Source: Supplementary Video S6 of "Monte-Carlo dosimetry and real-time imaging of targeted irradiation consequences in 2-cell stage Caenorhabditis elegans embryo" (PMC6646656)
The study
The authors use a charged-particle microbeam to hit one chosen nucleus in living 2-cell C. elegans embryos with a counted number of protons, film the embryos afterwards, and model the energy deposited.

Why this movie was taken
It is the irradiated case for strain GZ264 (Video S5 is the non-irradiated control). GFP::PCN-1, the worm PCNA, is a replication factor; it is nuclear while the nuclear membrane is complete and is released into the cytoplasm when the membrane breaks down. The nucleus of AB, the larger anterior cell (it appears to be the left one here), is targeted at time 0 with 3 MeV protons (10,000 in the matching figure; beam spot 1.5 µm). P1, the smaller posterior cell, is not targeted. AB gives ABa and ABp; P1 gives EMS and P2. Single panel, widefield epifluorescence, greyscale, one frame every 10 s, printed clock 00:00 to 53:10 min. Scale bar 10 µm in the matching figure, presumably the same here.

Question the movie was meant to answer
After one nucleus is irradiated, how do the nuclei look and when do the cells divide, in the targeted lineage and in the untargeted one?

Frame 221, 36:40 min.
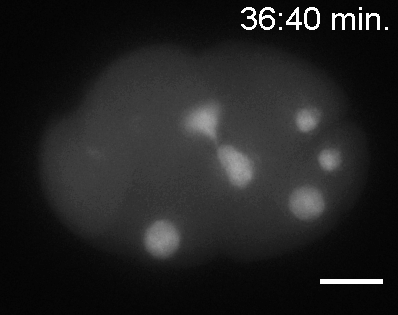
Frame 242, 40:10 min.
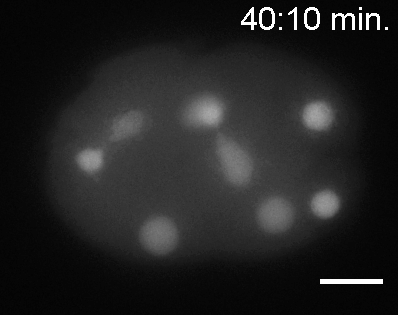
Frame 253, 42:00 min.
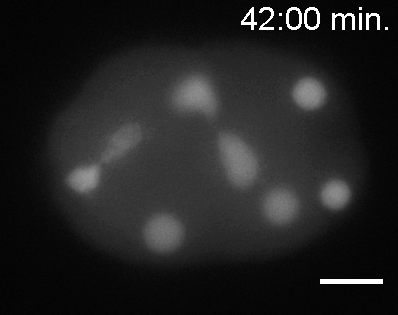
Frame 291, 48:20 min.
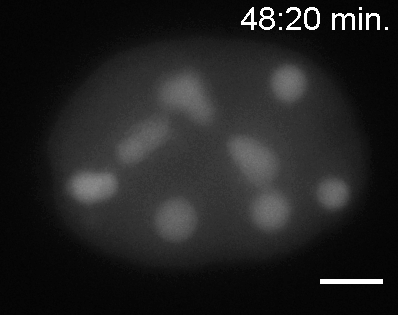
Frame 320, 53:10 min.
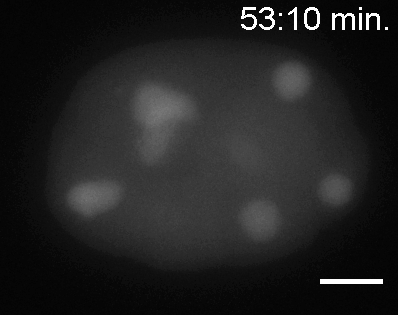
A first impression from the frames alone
One misshapen ABp daughter shrinks as it loses PCN-1, unlike the ordinary breakdowns in the same embryo. Seen: between 48:20 and 51:30 this teardrop nucleus dims and its outline contracts, mostly between 48:30 and 50:00, leaving a trace by 53:10. When EMS, ABp, ABa and MS lose PCN-1, their nuclear patch fades at roughly constant size, and the earlier AB-lineage nuclei drain in about one and a half to two minutes against about four here. Known from other systems: nuclei enclosing bridged or missegregated chromatin can have fragile envelopes that rupture in interphase. Inference: this may be envelope rupture and collapse, or a leak followed by mitosis, rather than a clean mitotic entry. If so, PCN-1 loss is not always a mitotic clock in damaged nuclei. Drift out of focus is the main alternative.

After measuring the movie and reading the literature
A damaged worm nucleus shrinks while leaking PCNA
In one irradiated worm embryo, one misshapen nucleus descended from the targeted cell contracted to about 60% of its area as it lost a nuclear protein, partly into the surrounding cytoplasm, while 13 of 13 other nuclei measured still had at least 85% of their area at about half loss.

AB was irradiated at time zero. Its daughter ABp divided with a chromatin bridge, giving two teardrop nuclei. The lower one, beside E, is the case: one nucleus in one embryo, and the only one of four AB granddaughters to lose PCN-1 before filming stops. No test of cause can be run here: there is no histone, spindle or envelope marker, no z-stack, and no later frame.

The observation holds. Outlined at half its own contrast, the nucleus falls from about 1,200 px to 700-740 px between about 47:50 and 52:20, more gradually than first described. Neighbouring E keeps its size. At about 0.7 of starting contrast, 13 of 13 comparators (seven here, six in the control) keep 0.96 or more of their area; the target keeps 0.84 raw, about 0.65 after correction with E. Ordinary nuclei also narrow late, EMS most, so only the order of events differs. Fading takes about 3 min against about 1 min in MS.

Artificial blur does not reproduce it. The cytoplasm above and right of the nucleus brightens 4-5 grey levels between 47:40 and 49:40, before MS opens, so PCN-1 most likely left into its own cell. Against a simple slow leak: this rise takes about 2 min, much like MS's, then stops while the nucleus keeps losing signal; a point to its left does not rise; and the nucleus moves and becomes rounder. The late phase may include rotation, movement in depth or a second compartment. A global step at frame 316 spoils raw values after it.

Interphase rupture is not shown. The leak starts about 22 min after ABp's breakdown and half-loss comes at 27 min, against 25 min for AB to ABp and 27 for EMS to MS: mitosis was due. Misshapen ABp and ABa did not contract (0 of 2), so shape alone is not enough. I favour mitotic entry with abnormal envelope opening (50%), over rupture and collapse (20%), two compartments (15%) and geometry (15%).

The paper's text reports bridges and delays; Figure 5 stops at 20 min. Supplementary legends add 8-cell asynchrony, not contraction; the Fig. S1 image could not be opened. The nearest opened result is collapse of lamin-depleted worm oocyte nuclei. What remains new is a single, unrepeated case in an irradiated-lineage blastomere (other irradiated movies end too early).

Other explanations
1. Interphase envelope rupture or transport failure, then collapse (about 20%). For: nucleus formed at a bridge, early volume loss, slow fading, residue. Against: expected time of mitosis; no marker to show interphase. Untested.
2. Two overlapping compartments: a main lobe breaks down normally at about 48-50 min and a lobe or micronucleus persists (about 15%). For: the cytoplasm rises for about 2 min then plateaus; the pole beside E seems to go first. Against: smooth area fall, no visible boundary.
3. Rotation or depth movement as main cause (about 15%; contribution after frame 299 likely). For: axis ratio falls 1.7 to 1.4, nucleus moves, plateau of cytoplasm, step at frame 316. Against: simulated blur fails; tilting an elongated nucleus should brighten it in widefield; neither explains the local cytoplasmic rise before 299. No z-stack, so not excluded.
4. Bleaching or display scaling: rejected as sole cause, since E keeps its area (1.0-1.1).

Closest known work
Nearest opened: PMC10337908 (passages): C. elegans oocyte nuclei without lamin collapse with marked volume loss under dynein/LINC force. Same: contraction of a weakened nucleus. Differs: germline, lamin depletion, no bridge, no PCN-1. What is left as new: one embryonic blastomere nucleus, formed at a bridge after irradiation, contracting while PCN-1 leaves.
PMC6646656 (source; passages, Figure 5, supplementary text): same embryo, bridges and delay; this nucleus not described.
PMC10355831 (passages): stepwise PLK-1-dependent pore disassembly in the zygote. Same: envelope opening can be staged with remnants. Differs: no irradiation; no contraction in passages read.
PMC10668030 (passages): envelope closure factors; poor closure gives smaller nuclei. Differs: assembly defect.
PMC10488725 (passages): asymmetric lamina disassembly in spd-3 embryos; different cause.
PMC10338514 (passages): inward shape fluctuations before breakdown in prophase; no large volume loss in passages.
PMC8080619 (review, passages): ruptured micronuclei around missegregated chromatin; differs in being micronuclei. PMC6465242 (listing only, not opened): collapsing micronuclear envelopes.
PMC5977546 (passages): GFP::PCN-1 leaves embryonic nuclei at envelope breakdown, the normal reading.
The search covered open titles and abstracts only.

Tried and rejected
Plain defocus: simulated blur gives larger area and softer edges. Bleaching or global dimming: E-corrected; contraction and slow fading remain, but the raw late drop is partly the frame-316 step. Duplicated frames: none. Threshold artefact: same measure on 13 ordinary breakdowns shows no early contraction. The upper ABp daughter's measure failed when it merged with a neighbour and was not used. Anterior, P3-side and 'mid' cytoplasm points were contaminated or changed early and not relied on; 'Ecyt' is a weak reference at the embryo edge. My earlier draft said twelve comparators; the count is 13.

